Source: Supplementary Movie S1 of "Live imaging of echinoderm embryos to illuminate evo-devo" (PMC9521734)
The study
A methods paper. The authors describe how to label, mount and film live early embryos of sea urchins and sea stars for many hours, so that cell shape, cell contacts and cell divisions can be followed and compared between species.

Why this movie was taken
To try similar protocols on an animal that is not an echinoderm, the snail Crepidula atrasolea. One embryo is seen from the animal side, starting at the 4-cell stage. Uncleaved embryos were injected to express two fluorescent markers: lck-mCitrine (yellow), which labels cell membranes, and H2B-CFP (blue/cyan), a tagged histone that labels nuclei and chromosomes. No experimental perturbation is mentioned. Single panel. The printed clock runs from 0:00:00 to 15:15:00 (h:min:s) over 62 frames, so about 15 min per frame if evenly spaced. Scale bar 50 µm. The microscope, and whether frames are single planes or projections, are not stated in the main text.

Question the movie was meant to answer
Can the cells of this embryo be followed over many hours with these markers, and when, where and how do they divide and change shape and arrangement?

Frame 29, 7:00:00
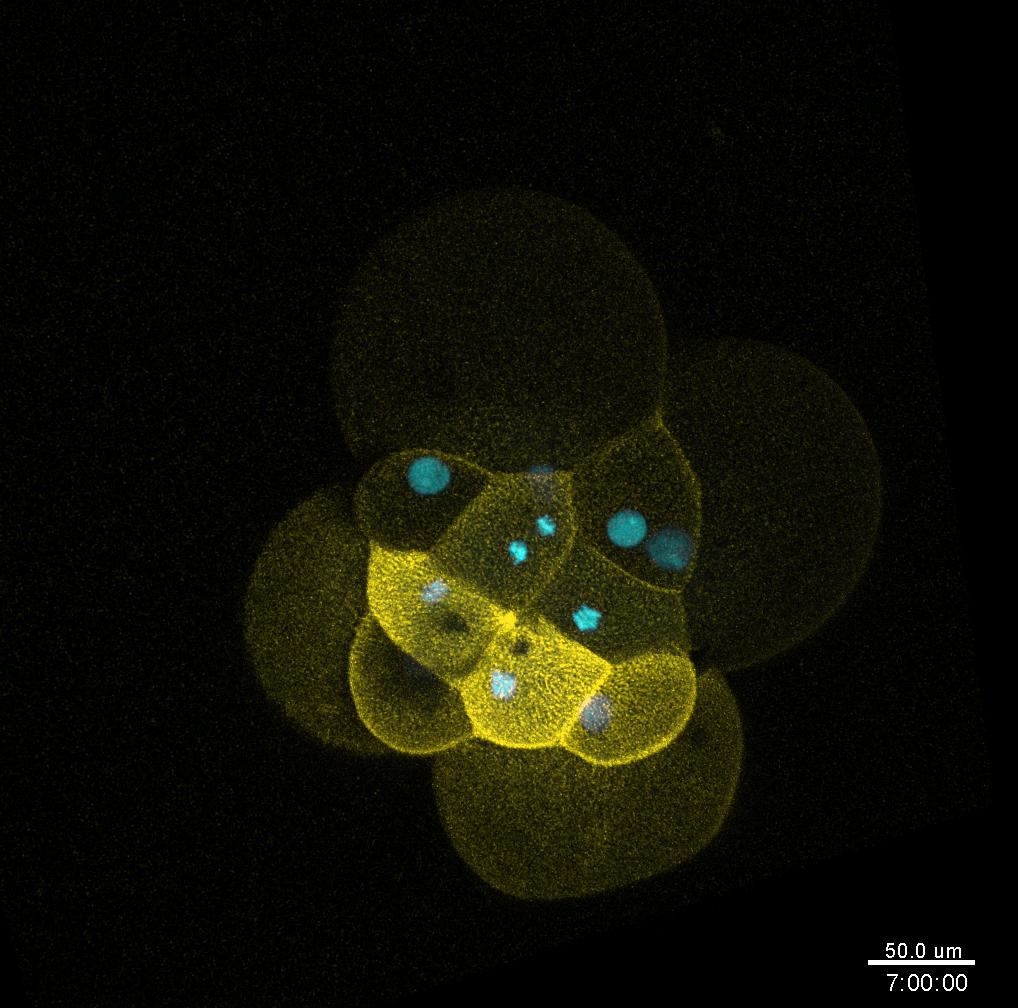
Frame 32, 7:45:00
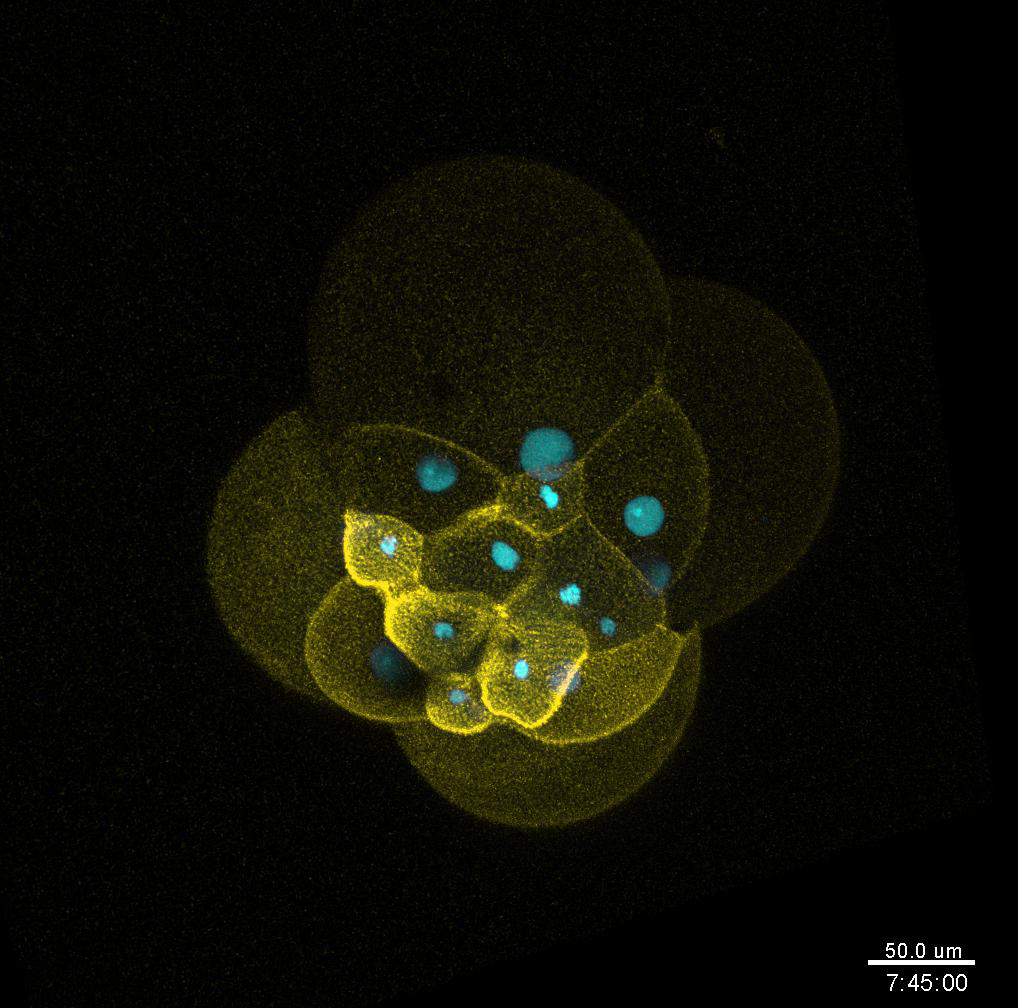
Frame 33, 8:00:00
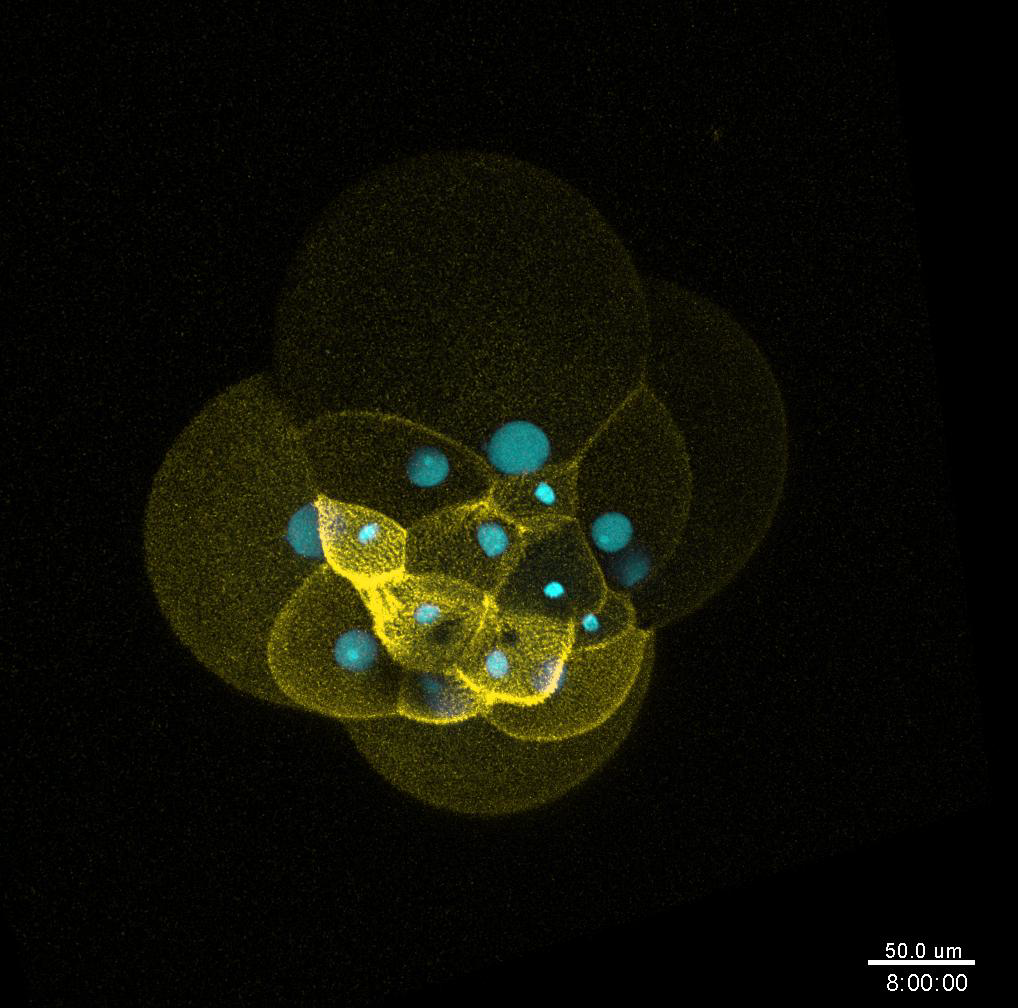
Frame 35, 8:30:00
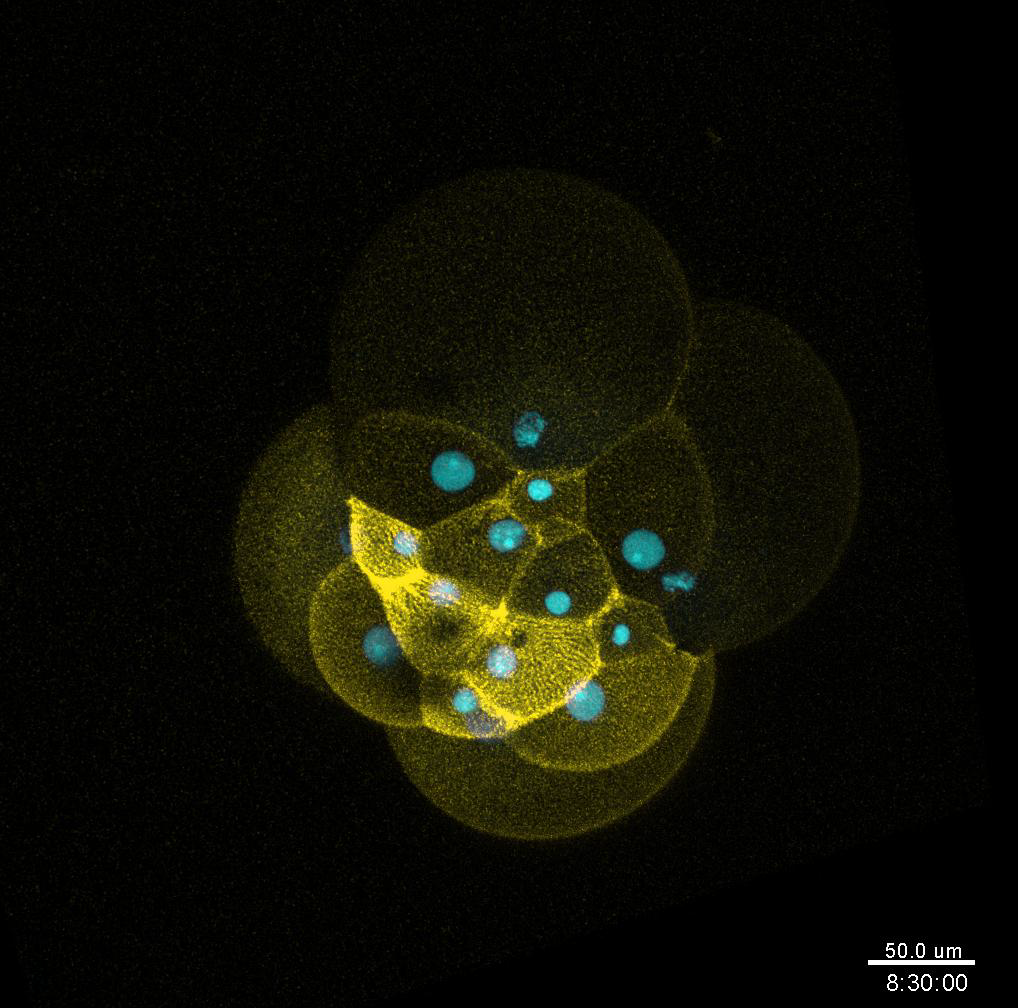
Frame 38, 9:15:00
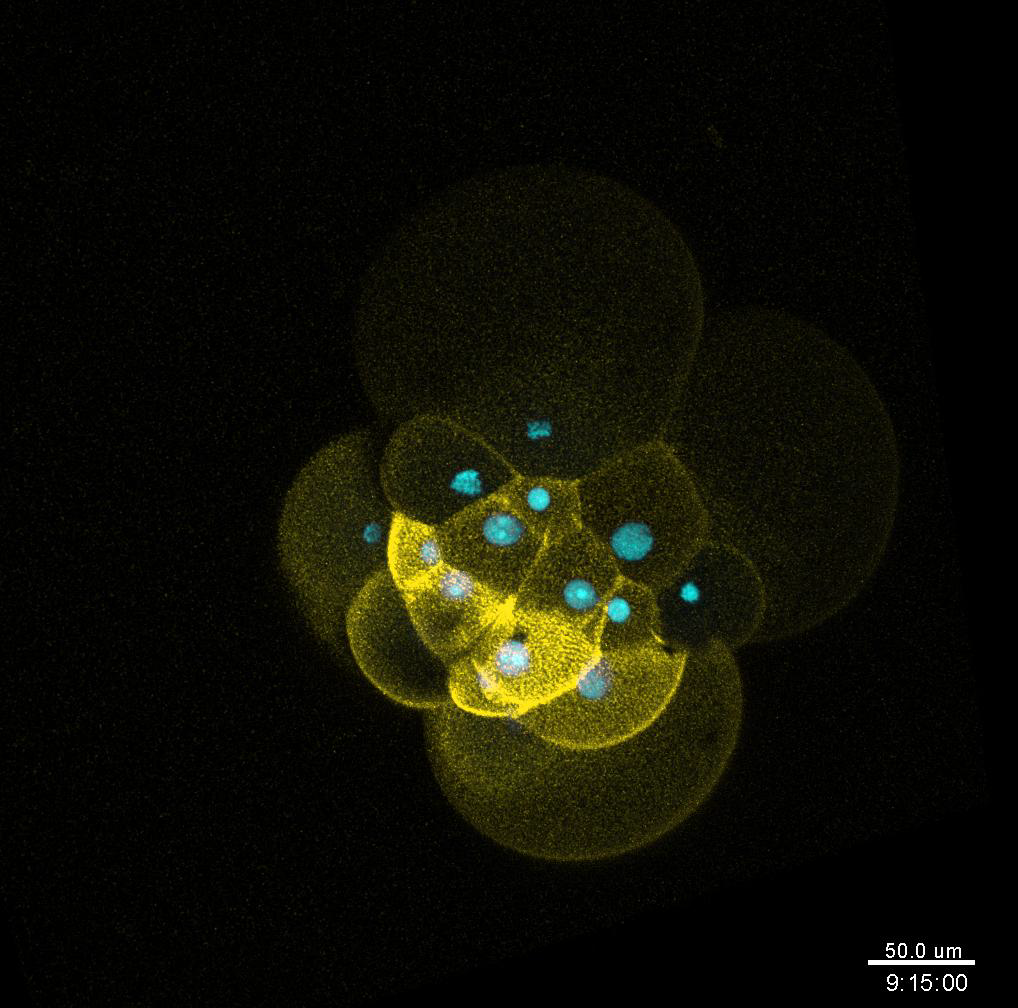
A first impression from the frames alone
The slow first-quartet lineage belongs to the quadrant whose macromere later divides alone, so it is probably 1d. The notes report the lag (about 45 min at 7:00-7:45, about 1.5 h by 15:15) but do not assign it to a quadrant. The micromere that lags buds at 2:00-2:30 from the same weakly labelled macromere that enters mitosis alone at 13:00 and buds a cell by 14:15. If that macromere is 3D, the slow lineage is 1d and its fast neighbour is 1c. The difference is visible about 6 h before the lone macromere division. Within the second quartet the neighbour's micromere (2c) also clumps its chromosomes at 9:15, while presumed 2d still has a round nucleus. Both first-quartet lineages are weakly labelled and the heavily labelled ones are intermediate, so lck load alone does not explain the order. Inference: a D-quadrant difference in cycle timing may exist before the 24-cell stage. Delayed, distinctive 1d behaviour is known in some other snails, where D identity is set early by a polar lobe.

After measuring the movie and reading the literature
Snail's slow head-forming cell sits in D quadrant
In one Crepidula atrasolea embryo, the slowest of the four cells that build the larval head comes from the quarter that appears to make the mesoderm founder cell; the same delay is already on record for Crepidula and the mud snail Ilyanassa.

First, the limits. This is one embryo, at 15-minute steps. No second snail movie, dorsal marker or perturbation is available, so the cause is untested.

A snail embryo is divided early into four quarters. One, D, makes the mesoderm founder cell 4d. The first reader proposed that the slowest of the four first-quartet cells belongs to D and so is 1d.

The tracking holds. At third cleavage two dim micromeres bud, one from each dim macromere, and shift clockwise. The slow one comes from the right-hand macromere, which enters mitosis at about 13:00 and has budded by 14:15. No other macromere is seen to bud, but two of the other three nuclei are hidden. Right as D also gives a clockwise A-B-C-D order with the dim pair as sisters. The source caption ends at the 25-cell stage, the stage reached when 3D makes 4d.

The delay is real but needs restating. At the first division 1c is in anaphase at 7:00, 1a and 1b at 7:15 to 7:30, and 1d at about 7:45. Counted from birth, 1c, 1a and 1b take 20 to 21 frames and 1d takes 23. So one of four is slow, by 30 to 45 minutes. At the next division 1c1 is in anaphase at 13:45, 1a1 at 14:30, 1b1 at 14:45 and 1d1 at 15:15. That cycle is no longer in 1d1 than in 1b1. The later gap is an inherited lag plus an early 1c1. A delay of 2d is not supported: it is in anaphase by frame 41. Nor is the whole D quarter slow, since 3d buds first.

Marker dose does not explain it: 1c and 1d have similar membrane and histone signal. At birth 1d looks about two thirds of 1c in outline, although it is partly overlapped and later spreads as wide.

The source paper gives no timing or quadrants for the snail. The nearest paper, the Ilyanassa lineage, settles novelty. It states that in both Ilyanassa and Crepidula 1d is born smaller and 1d, 1d1 and 1d12 are delayed, and cites Conklin 1902 for Crepidula. It also discusses early D behaviour before 3D is fixed. Its own delays, 30 to 35 and about 45 minutes, resemble those here.

What remains is a live example in another Crepidula species, and an early 1c1 that I could not find in print. Both need more embryos, faster imaging and quadrants assigned from 4d.

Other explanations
1) Individual variation or local damage slowed one cell that happens to lie in D (about 9%). For: n = 1. Against: it matches published order and size.

2) Marker load or light sets the order (about 2%). For: heavily labelled A/B divided later at third cleavage. Against: 1c and 1d have similar lck and H2B yet are the extremes.

3) Wrong lineage or quadrant (about 4%). Against: continuous tracking, clockwise third cleavage, sister pairing. For: two macromere nuclei are hidden at the end, so a second hidden bud is not excluded.

4) The gap is a fast 1c rather than a slow 1d. True for about half of the second-round gap; not true in the first round once birth time is counted.

5) Smaller birth volume is the immediate cause of the slow cycle. Compatible with the main explanation; cause untested.

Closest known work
NEAREST: PMC2676505 (opened), Ilyanassa cell lineage. Same: C and D enter third cleavage before A and B; 1d is smaller; 1d divides 30-35 min after 1abc; 1d1 divides about 45 min late although its cycle is only slightly longer (155 against 145 min). It states the smaller size and the 1d, 1d1, 1d12 delays for Crepidula too, and that they precede inductive choice of 3D at the 24-cell stage. Differs: C. atrasolea is not covered; in Ilyanassa 1a1 tends to lead, here 1c1 leads. Left as new: a live record in another Crepidula species (1 embryo), and the 1c1 lead.

PMC5603038 (opened), C. fornicata: reports 1d lineage lag only from about 48 h and 1q1 dividing just after 4d forms; here 1c1 reaches anaphase before the 4d bud is visible.

PMC3724503 (opened): 3D alone divides early to give 4d in C. fornicata; no 1d timing in the passages read.

PMC4673862 (opened): calls C. fornicata radially symmetric to the early 24-cell stage.

Conklin 1897/1902, Hejnol 2007, Henry 2006 not opened; known only through PMC2676505.

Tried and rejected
Rejected a lasting 2d lag: 2c condenses one frame earlier, but 2d is in anaphase by frame 41. Rejected lck or H2B load as the cause of the 1c/1d gap. Rejected reading the whole 1.5 h gap as a 1d delay: 1c1 is early and the 1d1 cycle equals that of 1b1 within error. Apical area once spread did not show a smaller 1d; the birth outline did, with overlap as a caveat. Could not confirm that all 3 other macromeres stay undivided: 2 nuclei hidden. Automatic tracking swapped cells after division and was re-measured from hand-checked positions; in a check the frame 48 and 51 values for 1a1 merge two nuclei and are not used. No repeated frames in frame differences.

